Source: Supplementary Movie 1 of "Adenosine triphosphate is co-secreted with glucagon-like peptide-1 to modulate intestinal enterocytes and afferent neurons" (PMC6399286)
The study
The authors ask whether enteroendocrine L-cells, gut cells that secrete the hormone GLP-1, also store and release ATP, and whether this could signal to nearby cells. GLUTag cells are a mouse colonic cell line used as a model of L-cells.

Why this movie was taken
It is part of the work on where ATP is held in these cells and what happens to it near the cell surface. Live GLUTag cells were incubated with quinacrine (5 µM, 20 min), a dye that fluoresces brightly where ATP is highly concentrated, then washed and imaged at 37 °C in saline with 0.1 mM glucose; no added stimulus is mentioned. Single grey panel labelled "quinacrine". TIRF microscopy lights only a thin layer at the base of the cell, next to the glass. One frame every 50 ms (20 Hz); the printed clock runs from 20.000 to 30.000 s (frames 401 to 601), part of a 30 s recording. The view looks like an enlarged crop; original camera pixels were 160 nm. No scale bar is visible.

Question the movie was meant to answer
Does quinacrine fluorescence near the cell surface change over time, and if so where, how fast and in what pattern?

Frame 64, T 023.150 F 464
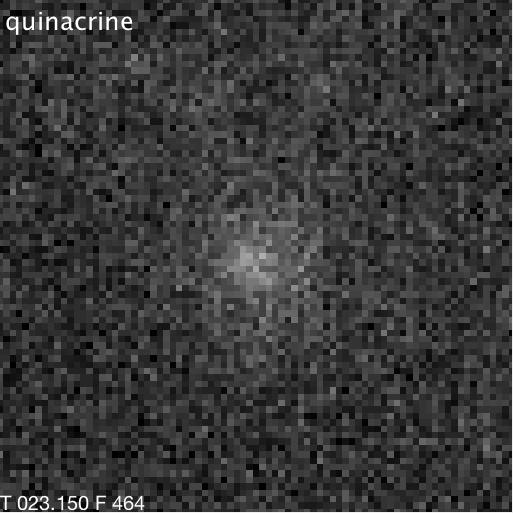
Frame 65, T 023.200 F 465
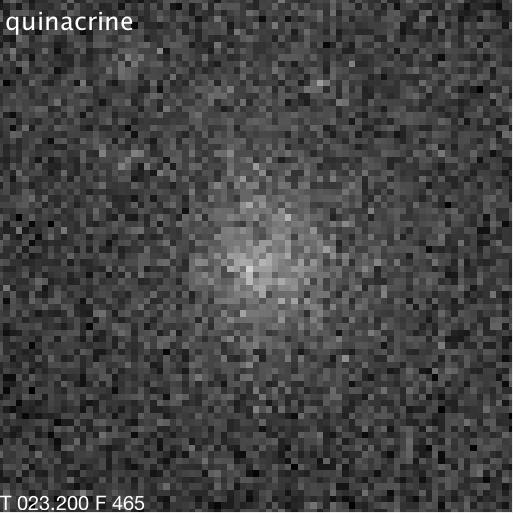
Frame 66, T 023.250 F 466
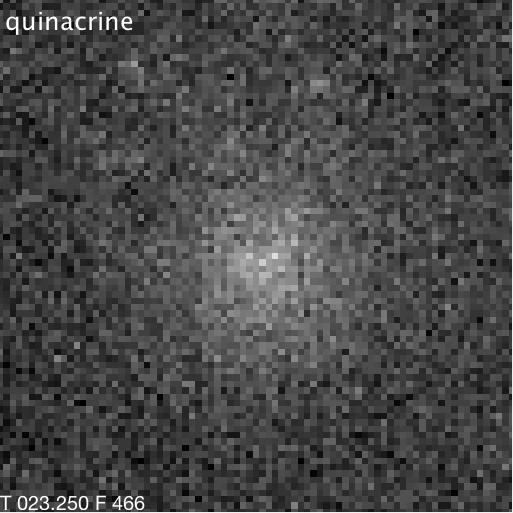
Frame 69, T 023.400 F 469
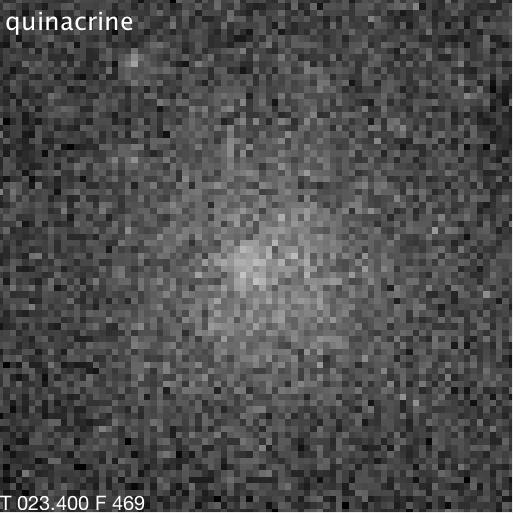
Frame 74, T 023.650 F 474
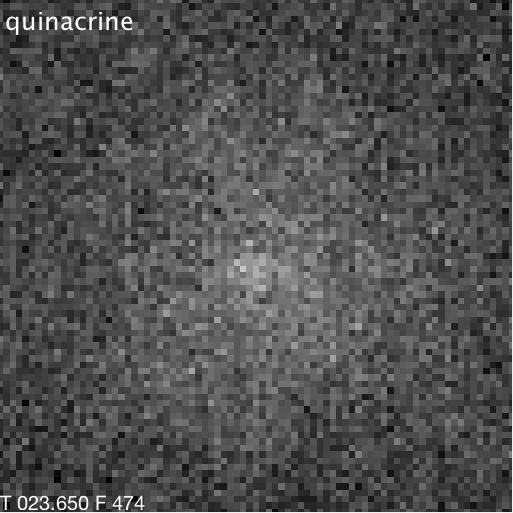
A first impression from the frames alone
The cloud carries far more visible signal than the store did before release. Frames: the store barely clears the noise before 23.1 s, then produces a cloud filling much of a patch about 13 µm wide. The earlier measurement put the gain at roughly a hundredfold. A small vesicle already in the evanescent field cannot simply redistribute visible dye to give this. Inference: the dye was strongly self-quenched or quenched by acid or contents, or most of a large compartment lay above the evanescent layer. The store's apparent width of about 0.8 µm also fits a cluster or a lysosome-sized organelle better than one small vesicle. A fluorescent spot's brightness would then be a poor guide to ATP content.

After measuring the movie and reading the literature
Opened dye store outshines its earlier self
In the one release event in this movie, a small dye-filled store in a gut hormone cell gave a cloud carrying roughly 70 to 80 times (conservatively) the light the store had shown before, so most of its dye must have been dimmed or sitting above the thin lit layer, but the movie cannot say which.

Cause and mechanism are untested here: there is no widefield channel, pH test, dye calibration or organelle marker, and there is one event.

GLUTag cells are a model of the gut cells that secrete GLP-1. Quinacrine, used to mark their ATP stores, is a weak base that also collects in acidic organelles. The first reader noticed one store giving a cloud far brighter than itself.

The pixels confirm this for 1 of 1 event. The resting store held 880 integrated grey units (95% CI 818-950). The first 50 ms frame of the cloud held 14-22 times that. The peak was 69-81 times by the conservative ring method, and up to 138 by Gaussian fit. The same measure before release never exceeded 7, and other puncta never exceeded 2-3 times their own means. Saturation and repeated frames are excluded; flat noise argues against strong display gamma, although linearity is not proved.

Could position explain it? For a small vesicle touching the surface, depth weighting gives at most about six-fold. For an organelle 0.8 um across raised 100-200 nm, 40- to 100-fold is arithmetically possible. The reader's "quenched or mostly out of view" therefore stands as a pair, and the movie cannot choose. The size argument for a lysosome or cluster is weak, since other puncta are as wide. The ATP conclusion is untested.

Several results limited my own reading. Constant-brightness diffusion models needed slow emptying, but a quick release that brightens while spreading fits better with fewer parameters. Slow emptying is therefore not shown, and acid quenching is not excluded. The one-frame precursor is marginal. A background rise began with the event and persisted; it could be retained dye or stray light. My trace lacks most of the small tail in Fig 1g.

The paper already names quenching and depth in one sentence. Fig 1g plots this event through a 300-nm mask that misses the integrated gain. Reviewers raised lysosomes and the authors could not exclude them. The Supplementary Information adds nothing on this.

Neither glow nor spread proves secretion. Blue light makes acridine-orange lysosomes leak, and nematode lysosome-related granules flash in the same core-and-cloud pattern. Leakage into the cytosol remains a serious rival. Alternating widefield and TIRF, bafilomycin or ammonium, varied light dose and a fusion marker would decide.

Overall: a real effect, anticipated by the authors. What is added is one number from one event.

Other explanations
Route (compatible with quenching, depth or both):
1. Secretory-vesicle exocytosis with dequenching, the authors' reading. For: outward spread, store falls to one third. Against: needs strong gain; no fusion marker. About 45%.
2. Leak or rupture of an acidic organelle into the cytosol, possibly light-driven. For: 491 nm streaming; blue light makes acridine-orange lysosomes leak; nematode granules show the same core-and-cloud flash under blue light; authors cannot exclude lysosomal dye and saw no AngII increase in same-cell tests; background rises with the event and stays high. Against: the rise reaches the far corners and could be outside light or drift; dose untested. About 35%.
3. Exocytosis of a lysosome-like organelle. For: quinacrine puncta are lysosomes in cochlear cells. Against: width 0.78 um is not distinctive among neighbours. About 20%.
Optics:
4. Depth alone: needs a large, lifted organelle. About 15-20%.
5. Pure acid quenching: fits one frame of sharp gain; continued rise needs another process. Not excluded.
6. Display, saturation or spliced frames: rejected as main cause; a mild nonlinear stretch could shift the figure. Under 3%.
7. Cluster rather than one organelle: not separable.

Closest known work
Nearest: PMC6399286 (source, opened): same event and same two explanations. What is left as new is only the integrated gain of one event.
PMC12610399 (opened at passages): blue-light flash of nematode lysosome-related granules; core brightens, cloud spreads, core ends below baseline. Same pattern; differs in being autofluorescence in worm gut and light-triggered.
PMC10459729 (opened): blue light makes acridine-orange lysosomes leak with green emission; no TIRF single-event gain.
PMC3776935 (opened): quinacrine vesicles in MDCK cells, average 0.9 um, staining like acridine orange; vesicles vanish, MANT-ATP TIRF at 1 Hz; no bright cloud in the passages read.
PMC4750035 (opened): quinacrine granules are LAMP1-positive lysosomes in cochlear cells.
PMC7464812 (opened): bafilomycin-sensitive lysosomal trapping of quinacrine.
PMC1876815 (opened): TIRF cloud of NPY-mRFP and pH unquenching of NPY-Venus at fusion.
Work separating acridine-orange lysis from fusion in astrocytes was searched for but not found in the open collection; not relied on.

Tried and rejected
Slow emptying over about 0.5 s: constant-brightness models needed it, and simulated instantaneous releases were recovered as instantaneous, but an instantaneous release with free brightness per frame fitted better, so I withdrew it as shown. Only instantaneous release of constant brightness is rejected (reduced chi2 14 and above).
Store does not flash in place: simulated flashes of 1-100x are recovered, and data show at most 0.2x to 0.5x. This holds only within the slow-source model, which fits less well; a two-Gaussian fit instead gave a narrow core about twice rest in f67-76. Not used as evidence against acid quenching.
Source totals of 260-415x are model-dependent and not claimed. One exponential fit ran to D 281 um2/s. The call-31 simulations had high chi2 from coarse sampling; the call-36 ones are about 1.
Frame-63 precursor: marginal, dropped. Dye capture by neighbouring puncta: mixed, no claim.

